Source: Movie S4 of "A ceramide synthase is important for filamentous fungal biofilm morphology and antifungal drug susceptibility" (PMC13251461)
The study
The authors compare gene expression in submerged biofilms and planktonic cultures of this filamentous fungal pathogen, then delete barA, a gene annotated as a putative ceramide synthase, and test biofilm form and response to antifungal drugs.

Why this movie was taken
To follow biofilms at higher magnification before and during treatment with the azole voriconazole (1 µg/mL, added to 18-hour biofilms for about 3 h). Four panels, named by printed labels: top row CEA10 (wild-type reference strain), bottom row CEA10 ΔbarA (null mutant); left column untreated, right column treated. The right-hand labels lack "+ vori" in the first frame and carry it in the last. Grey is transmitted light, showing hyphae; green is SYTOX Green (1 µM, present from the start of the experiment), a dye marking cells with compromised membranes. Spinning-disk confocal; only the bottom 30 µm of the biofilm was imaged. The printed clock, apparently hours:minutes of culture, runs from 16:00 to 20:30 over 10 frames, so probably 30 min apart. No scale is given.

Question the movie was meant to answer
What happens to hyphae and their SYTOX Green staining over time, with and without voriconazole, in each strain?

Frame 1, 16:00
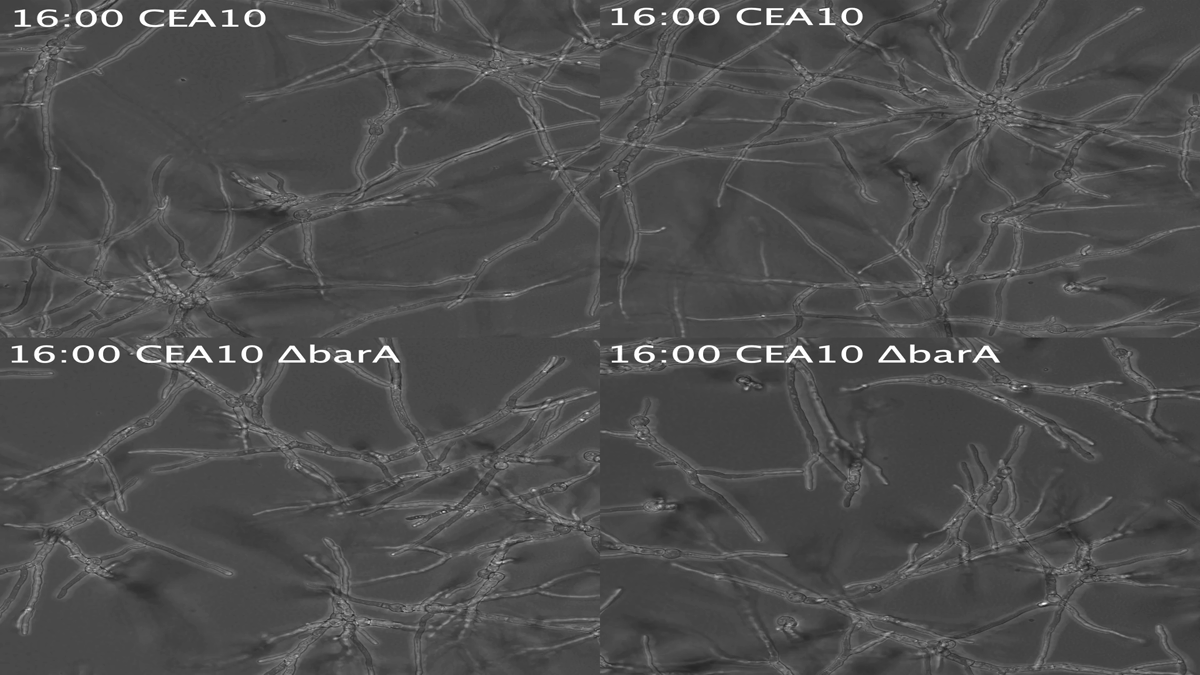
Each biofilm is a mesh of hyphae, tubular cells that grow only at their tips, fed by vesicles carrying membrane and wall-building enzymes, and that branch to fill space. Swollen bodies at the hubs, most likely germinated conidia, send filaments outward along the bottom of the culture.

Tip growth depends on a membrane rich in ergosterol and sphingolipids. Ceramide synthases make the ceramide core of sphingolipids, and in other filamentous fungi, losing a BarA-type enzyme disturbs tip polarity. Voriconazole blocks Cyp51, a sterol demethylase, so ergosterol runs down and abnormal sterols build up. The experiment therefore asks whether a membrane probably already altered in its sphingolipids tolerates sterol stress differently. SYTOX Green enters and binds nucleic acids only where the plasma membrane has failed.

At 16:00, about two hours before the drug is due, all four panels are untreated. Wild-type hyphae are long and slender, radiating from their hubs and crossing one another. ΔbarA hyphae look thicker and shorter, with blunt tips and closely spaced branches, as expected if growth is less well focused at the tip, though one frame cannot show growth rate. No SYTOX signal is evident in either strain, so the mutant's altered form is not accompanied by detectable membrane failure.

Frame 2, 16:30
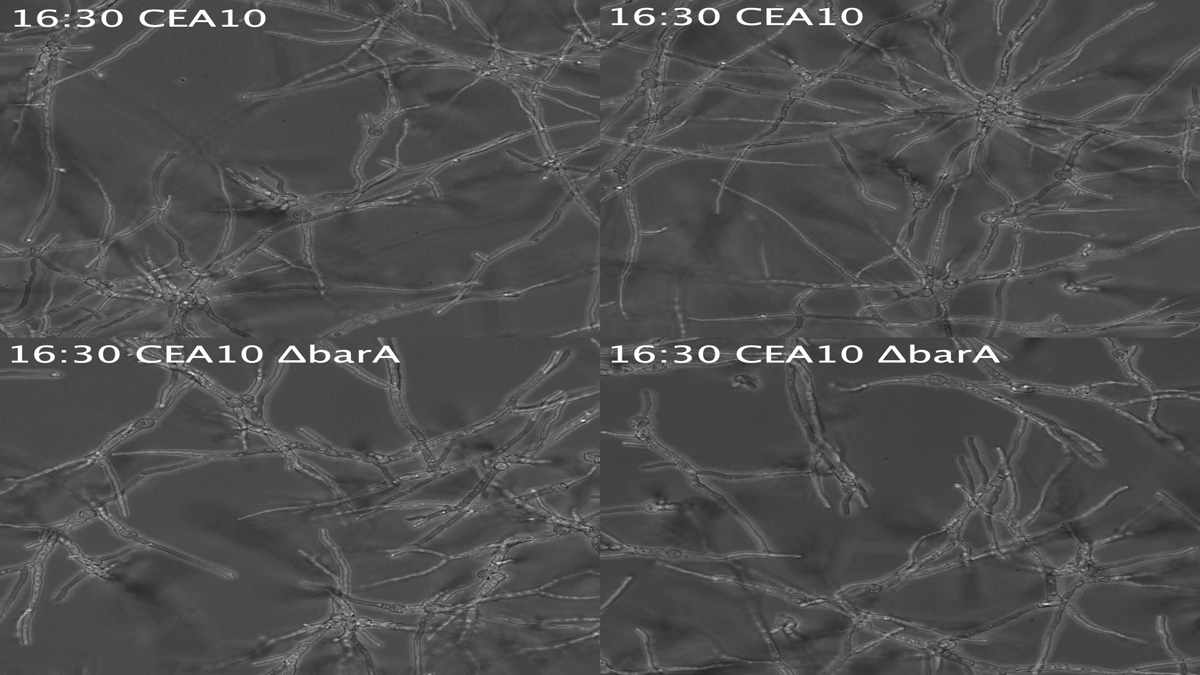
Both strains are still growing by adding membrane and wall at their tips, and no SYTOX signal appears, so the plasma membranes remain intact before the drug. In the wild type, several fine tips around the hubs lengthen modestly while others hardly advance, and short side branches emerge from older hyphae. Each of these needs a new site of polarised secretion on an existing wall, probably set up by redirecting vesicles along the cytoskeleton.

ΔbarA tips also advance. One lateral hypha now reaches beneath a neighbouring pair, another meets the hypha below it, and a cluster of upright branches lengthens slightly. The mutant can therefore sustain polarised extension, even though its tubes stay thick and blunt, which is compatible with a broader growth zone. The paired mutant hyphae also draw closer together, probably by bending or drifting of a loosely held part of the mycelium rather than by growth. Uneven extension and filaments leaving the focal plane preclude a fair comparison of rates.

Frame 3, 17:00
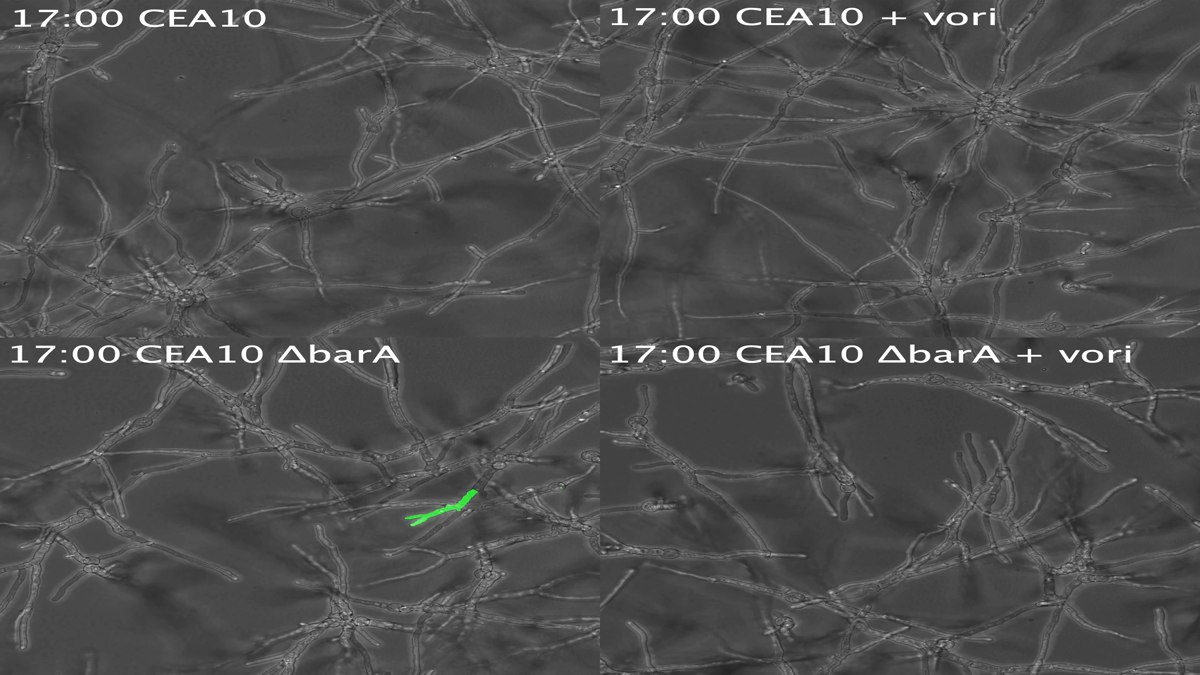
A forked apical segment of an untreated ΔbarA hypha has lost its membrane barrier, so SYTOX Green has entered and bound its nucleic acids. The signal fills both short tips and the stem behind them but stops abruptly short of the hub. That edge probably marks a septum whose pore has been sealed: Aspergillus fumigatus carries Woronin bodies at its septal pores, which plug them after injury and limit cytoplasmic bleeding (PMC5345055). The segment was unstained at 16:30, so it failed within half an hour, without drug. A weak tip membrane or wall in the mutant may be the cause, but one event cannot separate this from chance lysis or from handling of the plate.

Handling is likely, because all four fields, untreated ones included, jump slightly together between 16:30 and 17:00, and the treated panels now carry "+ vori". Voriconazole was therefore probably added in this half-hour, earlier on this clock than the 18 hours stated. Neither treated panel shows SYTOX signal. Both mutant biofilms and the untreated wild type still extend tips, whereas three treated wild-type tips that had lengthened clearly by 16:30 now barely advance. That fits a rapid growth-inhibiting effect of the azole, which in other work on this species represses growth within an hour (PMC6078979).

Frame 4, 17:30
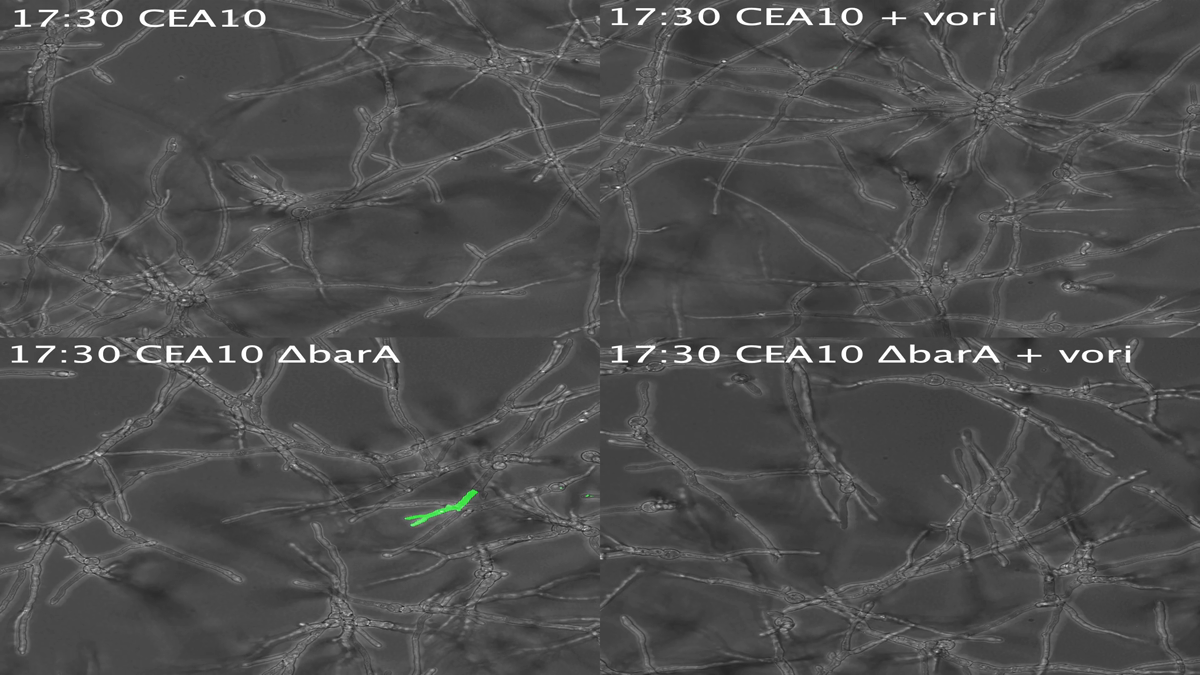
The membrane failure in the untreated ΔbarA hypha has stayed confined to the segment it began in. SYTOX Green still fills the same fork and stops at the same sharp edge, which supports a sealed septum that isolates the dead compartment while its neighbours keep their barrier. Its branches neither lengthen nor change course, as expected once a tip has lost turgor and can no longer drive growth. A faint speck of signal at that panel's edge is too small to call a second failure.

The mutant labelled as treated is still growing: a lateral hypha extends its free end, and several blunt tips in a branched cluster advance slightly. The treated wild-type tips beside it hardly move, while several untreated wild-type tips still lengthen. This contrast supports early growth arrest by voriconazole in the wild type, although it rests on few tips in one field. Neither treated panel gains clear SYTOX signal, so growth can stop while the plasma membrane still excludes the dye. Ergosterol made earlier would remain in the membrane, so little early failure is expected.

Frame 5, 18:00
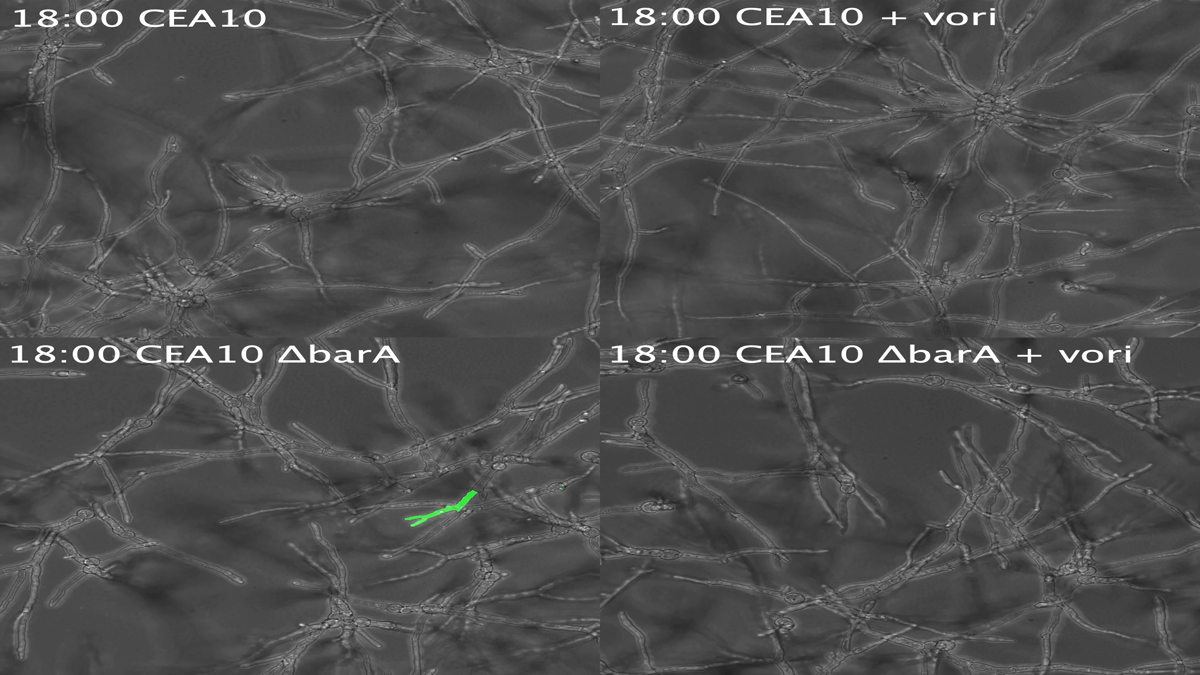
Both mutant panels are still behaving like living mycelium. In the ΔbarA panel labelled as treated, several blunt tips advance slightly: the lateral hypha extends its free end again, the diagonal hypha below its branch point lengthens a little, and the downward-pointing cluster gains slightly. Vesicle delivery and turgor therefore still support tip growth. The neighbouring upright branches change their spacing, more likely by bending or drifting than by growth.

Treated wild-type tips stay almost where they were an hour ago, while many untreated wild-type tips have gained length over that hour, though their advance is now slowing too. Voriconazole therefore seems to hold wild-type extension without breaching the membrane, and in this strain pair the mutant is the one that keeps growing under the drug.

No new SYTOX signal appears. The failed untreated ΔbarA segment keeps its boundary an hour after it first stained, so its neighbours remain protected, and the faint speck at that panel's edge is no longer evident. The clock has reached the stated dosing time, but the label and the plate movement before 17:00 suggest the drug has already been present for an hour or more, so this is probably an early treated state rather than a baseline.

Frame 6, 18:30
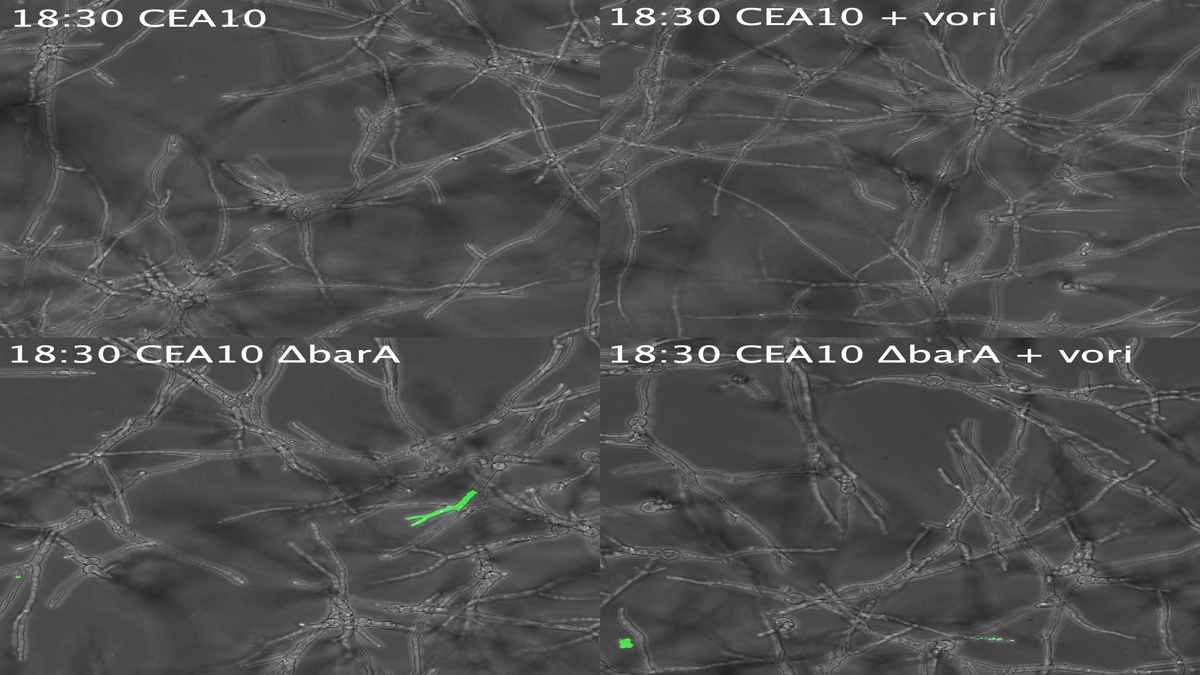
Membrane failure now appears in the ΔbarA biofilm labelled as treated, while both wild-type panels stay free of SYTOX signal. The dye marks two separate places. One is a compact patch beside a short upright hypha, perhaps a swollen cell or nucleic acid released from a burst one. The other is a thin, broken row along a filament, which could be nuclei staining within a multinucleate compartment.

If the drug went in between 16:30 and 17:00, these sites failed after about 1.5 to 2 hours. That is early: in other work wild-type A. fumigatus hyphae survived at least 2.5 to 3 hours of voriconazole at every concentration tried (PMC6078979). A mutant membrane with altered sphingolipids might have less reserve, but one untreated ΔbarA segment also failed, so chance lysis remains possible.

Most treated mutant hyphae remain unstained, and the lateral hypha and a neighbouring tip still advance slightly, so growth has not been broadly arrested. In untreated ΔbarA, the dead fork keeps its boundary but stains more thinly, perhaps as nucleic acids degrade or leak; a new small speck there is ambiguous.

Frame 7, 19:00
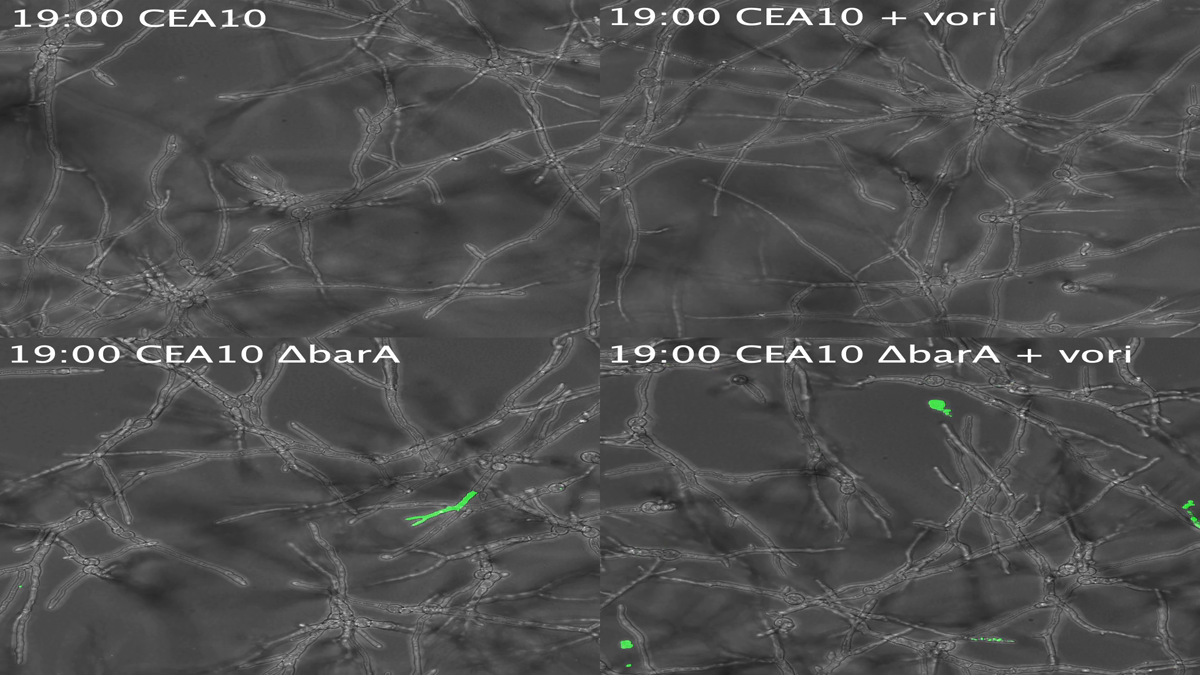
Membrane failure is spreading through the treated ΔbarA biofilm, and some of it looks like bursting rather than slow leakage. A compact SYTOX-stained mass lies in formerly empty medium just beyond the upright cluster, with small fragments trailing back toward one of its tips. Voriconazole is known to make wild-type A. fumigatus hyphae expel their cytoplasm suddenly (PMC6078979), and turgor could do the same here through a weakened wall. The source is uncertain, however: the nearest tip is unstained and has itself advanced in this half-hour, so either it burst only briefly and resealed, or the contents came from a hypha outside the focal plane. Clumped signal also appears along a hypha at the panel's edge. The earlier patch has shrunk and now has a separate fragment, which favours released nucleic acid over a swollen cell.

Neighbouring mutant tips still advance slightly, so damage is local. Treated wild type gains no signal, and untreated ΔbarA keeps only its old dead fork and a faint speck. That pattern supports a combined effect of barA loss and voriconazole, perhaps because sterol stress strains a membrane already altered in sphingolipids, but the events are few and each condition has only one field.

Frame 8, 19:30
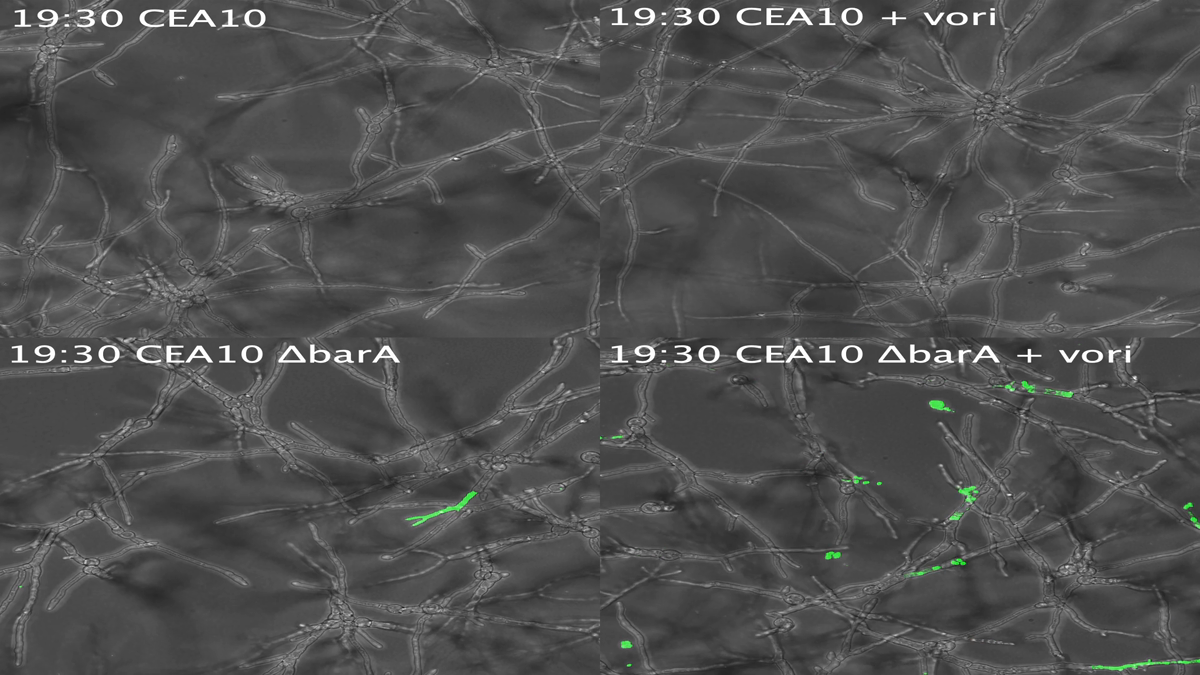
Membrane failure in the treated ΔbarA biofilm has accelerated: the stained area more than triples within half an hour, jumping from a few scattered sites to most parts of the field. Hyphae now fail behind their tips as well: SYTOX Green marks a branch junction at the base of the upright cluster, a stretch of the upper filament, a diagonal hypha and a long run at the lower edge. Patches within hyphal outlines are probably nuclei and cytoplasm in breached compartments. Beads beside the hub and a clump just beyond a downward-pointing tip look like expelled contents. The earlier thin row no longer stains, perhaps through loss or degradation of nucleic acid.

Separate sites failing together, with unstained hyphae between, suggest many compartments reaching a limit independently. The limit need not be loss of ergosterol: in wild-type A. fumigatus, killing by azoles tracks build-up of the Cyp51 substrate eburicol, which drives wall-carbohydrate patches that push the membrane inward until the compartment fails (PMC11282106, PMC6078979). Whether patches form here is not visible. Treated wild type remains unstained and untreated ΔbarA gains no clear failure, so a drug–mutation interaction now looks much likelier than chance lysis.

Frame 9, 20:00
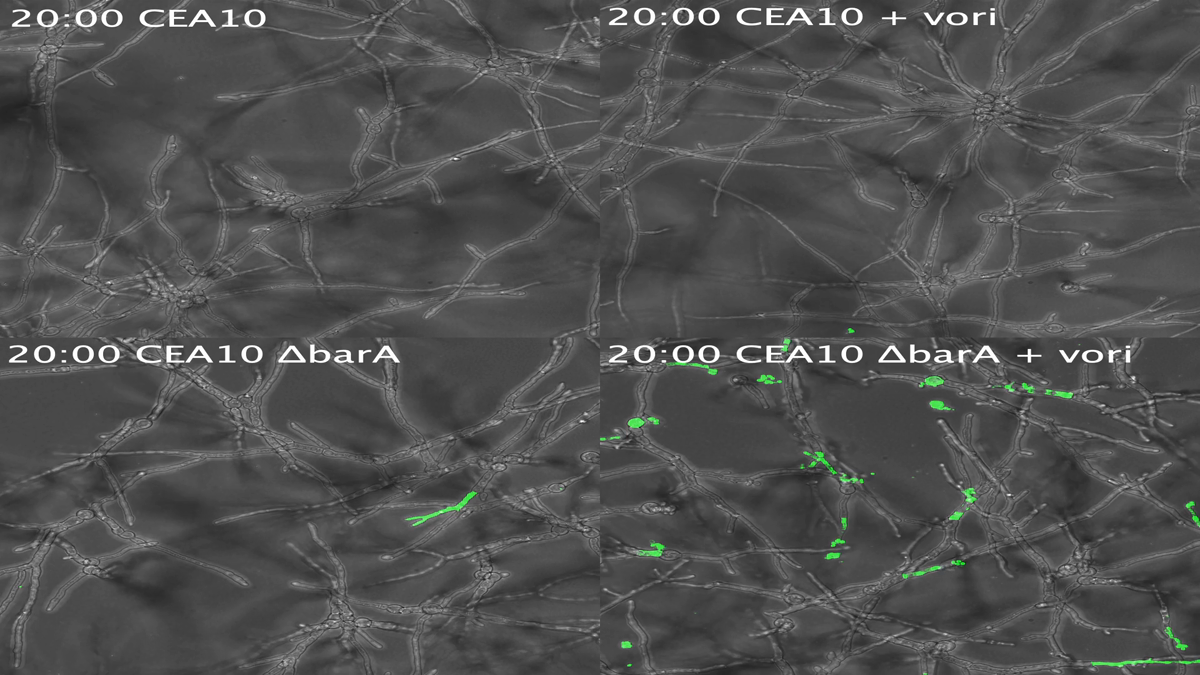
Membrane failure in the treated ΔbarA biofilm has now reached its oldest cells. Two swollen bodies that were clear half an hour ago, probably the germinated conidia, are filled with SYTOX Green, each with stained clumps beside it. These cells no longer elongate, so weak growing tips cannot explain all the death. Sterol stress probably acts on the plasma membrane throughout the mycelium, with wall rupture expelling contents at some sites.

New failures also mark a central branch junction, filaments at the panel's edges and a compartment beside another swollen body. The downward-pointing hypha now stains at its apex and inside, just behind the earlier clump, supporting my reading of that clump as expelled contents. Unstained stretches remain between dead ones, so septa may still be isolating damage. The lateral hypha, which had been extending, no longer visibly advances, suggesting that growth is stalling even where the membrane still excludes dye.

Treated wild type gains one small speck, too little to call hyphal death; untreated ΔbarA keeps only its old fork and a faint speck.

